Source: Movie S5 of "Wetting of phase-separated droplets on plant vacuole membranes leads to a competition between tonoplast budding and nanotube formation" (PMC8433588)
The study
The authors image living Arabidopsis thaliana embryos while their vacuoles are being remodelled into protein storage vacuoles. They ask what the storage-protein-containing compartments inside the vacuole (called luminal droplets) are physically, and how they relate to the tonoplast, the membrane around the vacuole.

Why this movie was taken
It is one of the tests of the physical nature of the droplets. A living embryo was exposed to 4 % 1,6-hexanediol, a chemical often used to probe weak interactions holding compartments together. Confocal live imaging, one merged panel. Green is the tonoplast (the paper's marker is GFP-TPK1); magenta is the vacuole interior, including droplets, probably stained with neutral red (the legend for this movie does not name the markers). Field of view 19 µm x 22 µm. 1 s of movie is 7 s real time; no clock is printed, and the moment of hexanediol addition relative to the first frame is not stated.

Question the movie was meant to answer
Does hexanediol affect the droplets and the membrane around them, and if so, how and how quickly?

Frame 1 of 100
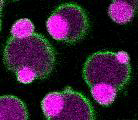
Each embryo vacuole here is an acidic, membrane-bound compartment being converted into a protein store. In developing seeds, 12S globulins and 2S albumins are delivered through the secretory pathway and accumulate in the vacuole, to be digested after germination to feed the seedling. The tonoplast, marked by what is probably the TPK1 potassium channel fused to GFP, encloses a dilute lumen and, in most vacuoles, one or two compact droplets about 2 to 4 µm across; the lower-left vacuole shows none in this plane. The droplets hold far more of the lumenal stain, probably neutral red partitioning into concentrated protein.

The droplets sit against the tonoplast and bend it to different degrees. In the left vacuole both fill buds set off by inward creases, in the right vacuole the large one fills a bud with a shallower neck, and in the top vacuole the outline stays almost round. The lower vacuole carries a small pointed ridge close to where its droplet ends. TPK1 follows the droplets' outer edges, while their inner faces meet the lumen directly. Such shapes fit a liquid that wets the membrane: in model vesicles the droplet's interfacial tension kinks the membrane at the contact line (PMC10203268). A soft gel could look similar in a still.

Hexanediol weakens hydrophobic contacts, so weakly held droplets should dissolve and may release the membrane; it could also perturb membranes directly. In this frame the droplets are intact and sharply bounded, though whether hexanediol has already reached them is unknown.

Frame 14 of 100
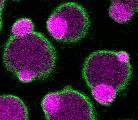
The droplets have begun to dissolve into the vacuole lumen, as expected if hexanediol has reached them and is loosening the weak contacts that hold the storage proteins together. In the left vacuole the smaller droplet loses about half of its profile area, mainly by retreat of its lumen-facing surface, while its outer side stays against the tonoplast. The droplet in the lower vacuole fades on its inner side and loses about a third, and its boundary blurs. Meanwhile the lumens stain more strongly, even in the lower-left vacuole where no droplet lies in this plane, so material or dye is probably passing from droplet to lumen within each vacuole.

The other droplets lose only about a tenth to a fifth. The right vacuole's tiny droplet is no faster than large ones, so surface per volume does not by itself set the pace; hexanediol may reach vacuoles at different times. The tonoplast remains continuous. It begins to relax where loss is greatest: the bulge around the left vacuole's shrinking droplet flattens and its bordering creases become shallower, while the bud on the opposite side of that vacuole keeps its neck. Focal drift could change individual profiles, and dye redistribution alone could brighten lumens, but shrinkage alongside lumenal gain favours dissolution.

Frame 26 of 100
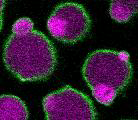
Dissolution now runs to completion in some droplets, and the tonoplast responds differently depending on the bud. In the left vacuole the smaller droplet disappears and its shallow bulge relaxes to a slight corner, suggesting that the droplet had been holding the membrane out. The lower vacuole's droplet fades almost to lumen level, leaving a rounded shoulder, and the pointed ridge beside its contact line flattens into a blunt apex. That is what the membrane should do when a droplet interface stops pulling on it.

The left vacuole's other droplet loses much of its stain, yet its tonoplast bud keeps most of its size and its narrow neck. Excess membrane, the neck, or residual protein probably stabilises that shape. The droplet thus thins within its wrapping, whereas the top vacuole's droplet blurs mainly at its lumen-facing edge. The right vacuole's large droplet becomes patchy, perhaps as hexanediol loosens it unevenly. The strongly stained profile in the vacuole at the upper-right edge also fades.

The lumens do not dim alongside, which argues against simple bleaching. Size alone does not set the order: the right vacuole's tiny droplet outlasts the lower vacuole's larger one, so the vacuole a droplet sits in also matters. The tonoplast shows no visible rupture.

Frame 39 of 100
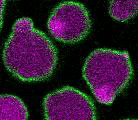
The tonoplast relaxes as the remaining droplets lose their contrast with the lumen. The left vacuole's main bud now opens on one side: the crease on its outer flank flattens into the vacuole's side as its stain falls close to lumen level. The crease facing the top vacuole stays distinct, so loss of droplet contrast frees one flank well before the other. Excess membrane, unstained residual protein or local cytoplasmic support could hold that side.

The right vacuole's bud, never strongly necked, becomes a funnel while its droplet still keeps more than half of its contrast. The flank facing the lower vacuole is nearly straight, whereas the opposite flank keeps a slight dent. Falling interfacial tension would do this: a droplet-lumen interface that once pulled the neck inward now pulls less. A direct effect of hexanediol on the membrane could contribute. The droplet fades with a diffuse inner edge, and a less stained region inside it persists through much of the interval, so uneven loosening remains plausible.

The same vacuole's tiny droplet shrinks to a trace, and its bud collapses into a sharp corner with the membrane still continuous. As in the left vacuole, the smaller of two droplets sharing a lumen goes first, so size probably matters within a vacuole. The top vacuole's droplet also contracts, and the lower one's is essentially gone.

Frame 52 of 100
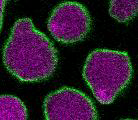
The two remaining droplets keep dissolving, while the emptied tonoplast changes much more slowly. The top vacuole's droplet shrinks to a faint patch against the tonoplast as its lumen stains more strongly, and the right vacuole's retreats toward the tip of its funnel; both fall from about half to about a third of their starting contrast. Both last where they touch membrane, consistent with loss from the lumen-facing side and perhaps with membrane adhesion.

The left vacuole's main bud loses the last of its excess stain, yet its shape barely responds. Its outer flank, already straightened, merges smoothly with the vacuole's side, and the notch facing the top vacuole stays almost as deep, about half a micrometre. Visible droplet material is therefore not needed to keep this notch; slack membrane, weak attachments or unstained residual protein could delay its relaxation. The slight dent beside the right vacuole's funnel becomes shallower as its droplet fades.

The right vacuole's empty corner persists and its TPK1 signal becomes stronger than elsewhere on the same tonoplast, possibly because the collapsed bud leaves a fold of surplus membrane. The membrane stays continuous, so droplets dissolve without visible vacuole rupture.

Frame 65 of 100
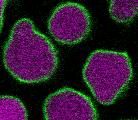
The last two visible droplets finish dissolving, leaving the lumen of each vacuole evenly stained. The top vacuole's patch fades into its lumen first; the right vacuole's lasts a little longer at the tip of its funnel. No droplet re-forms, so hexanediol probably still keeps the contacts between storage proteins too weak for condensation. Stain stays inside each vacuole, and the lower-left vacuole remains brighter than its neighbours, which suggests that tonoplasts keep their contents separate.

The membranes now change less than the droplets, but they have not stopped. The top vacuole is nearly round. The remaining dent beside the right vacuole's funnel smooths as the last droplet stain goes, as expected if that droplet had been pulling the membrane inward, although the funnel itself and the pointed empty corner remain. The left vacuole's one-sided notch becomes slightly shallower without any visible droplet stain. Slow relaxation of slack membrane against drag from the surrounding cytoplasm would fit, and slow loss of unstained residual protein cannot be excluded. Surplus tonoplast can otherwise stay bent unless the vacuole swells or loses membrane.

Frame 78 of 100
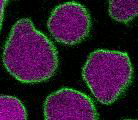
The droplets have reached a plateau: they stay dissolved, the lumens remain evenly stained, and the tonoplasts hold nearly the same outlines. Continued hexanediol probably keeps the storage proteins dispersed. The lower-left vacuole still stains more strongly than its neighbours, so the tonoplasts have probably not become freely leaky to the stain.

The left vacuole keeps its blunt, one-sided bud, and the right vacuole its funnel, although neither contains a visible droplet. The notch beside the left bud varies a little between frames but changes little overall. Stain in the left bud is no stronger than in the main lumen, and looks slightly weaker toward the tip, giving no sign of concentrated protein there. These non-spherical shapes imply that the tonoplast has more area than its enclosed volume needs and is under too little tension to round up quickly; cytoplasmic support could also help.

The right vacuole's empty corner stays pointed and rich in TPK1, as a lasting local fold of membrane would be.

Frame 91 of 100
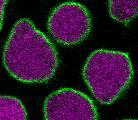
The left vacuole's bud is still relaxing, well after its visible droplet stain was lost. Its notch stays distinct at first, then grows shallower later in the interval, to roughly a third of a micrometre or less. The bud widens at its base and now slopes almost smoothly into the body, with no stain concentrated inside. Part of this membrane is therefore relaxing slowly rather than being held permanently.

With no visible droplet pulling the neck inward, membrane bending elasticity and tension probably smooth the sharp inward curve, slowed by drag from the surrounding cytoplasm or by weak attachments. Slow loss of unstained residual protein, or a direct effect of hexanediol on the membrane, could also contribute.

The right vacuole keeps its funnel and TPK1-rich corner, so relaxation is uneven, and surplus area or local support probably still holds those shapes. No droplets re-form, and the tonoplasts remain continuous around their stained lumens.

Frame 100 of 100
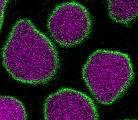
The vacuoles end the movie without droplets, and their tonoplasts are continuous but still not all round. The left vacuole's notch flickers by about a tenth of a micrometre between frames with little net change here, yet it is now much shallower than while the bud still held its droplet. The membrane has therefore relaxed gradually, with small fluctuations on top. Low tension would allow such flicker, though small focal shifts could contribute. The right vacuole keeps its funnel and its TPK1-rich corner, while the top one stays round.

Lumen stain remains even within each vacuole and strongest in the lower-left one, giving no sign of re-condensation or gross leakage. Taken together, dissolution of the droplets was accompanied by relaxation of the sharpest membrane bends, quickly at some contact lines and slowly at the left bud's notch. This supports weakly held protein condensates that help shape the tonoplast. Hexanediol could also soften the membrane directly, and dissolution alone does not prove that the droplets were liquid.

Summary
Embryo vacuoles store seed proteins by concentrating them into droplets inside an acidic lumen bounded by the tonoplast. At frame 1, compact, strongly stained droplets bent the tonoplast of several vacuoles, some into necked buds. By frame 14 droplets were shrinking and lumens staining more strongly. By frame 26 the left vacuole's smaller droplet had gone, the lower vacuole's had nearly gone, and the ridge beside it had flattened. By frame 39 the right vacuole's tiny droplet was a trace and the outer flank of the left vacuole's main bud had opened. The last visible droplets dispersed by about frame 65. The droplets probably lost their weak protein contacts and stopped supporting the curved tonoplast. None re-formed by frame 100; tonoplasts stayed continuous. The left bud's remaining notch relaxed slowly, from about 0.7 µm deep at the start to about 0.5 µm near frame 52 and 0.25 µm at the end.

Each movie second is 7 s of real time, but without the playback rate frames cannot be converted into seconds. At an assumed 10 frames per second, frame 26 would be about 18 s and frame 65 about 45 s after the start.

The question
Hexanediol exposure was accompanied by loss of every visible droplet and by opening or flattening of most sharp bends, without visible tonoplast rupture. Frames 1, 26 and 52 show this best; frames 78 and 100 show that it lasted. Loss began by frame 14 and finished by about frame 65, probably within about a minute, but the time since addition is unknown.

The movie answers clearly that droplets and membrane shape change, but only partly why. It supports weakly held condensates that shape the tonoplast. It shows no untreated control or washout itself, but companion movies help: droplets flow together in untreated embryos, as liquids do, and re-form after hexanediol is washed out, so the loss is reversible. This movie follows dye rather than protein and cannot separate droplet loss from direct effects of hexanediol. In yeast, 5 % for 10 minutes left vacuole appearance and cytosolic pH unchanged but altered the cytoskeleton (PMC10376917), so weakened cytoplasmic support is one alternative. A slight focal change may also contribute to profile changes.

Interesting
First, bud relaxation and droplet fading are not locked together. The right vacuole's shallow neck became a funnel while its droplet kept over half of its contrast, whereas the left bud's inner notch went on relaxing long after its stain was lost. Interfacial tension, adhesion and membrane slack may differ between buds. I am moderately sure of the order, less of the cause. Volumetric imaging with a tagged storage protein and a membrane-tension probe would test it.

Second, the TPK1 signal at the right vacuole's corner rises as its droplet disappears, from slightly below the rest of that tonoplast to about 20 % above it by frame 52 and 40 % near the end. The collapsed bud may fold surplus membrane. TPK1 is not generally weak over droplets: the left vacuole's small bud is bright from the start. Confidence in the rise is fairly good, in the fold low; a lipid dye and super-resolution imaging would test it.

Third, droplets do not dissolve in order of size alone. Both droplets of the left vacuole, and the lower vacuole's, fade before the large ones in the top and right vacuoles, but where two share a lumen the smaller goes first. Hexanediol entry or lumen composition may differ between vacuoles. The lower-left vacuole, with no droplet in this plane, brightened by about a sixth by frame 26, perhaps from a droplet dissolving above or below. The order is clear, its cause a guess; imaging whole vacuoles with tagged storage proteins would test it.

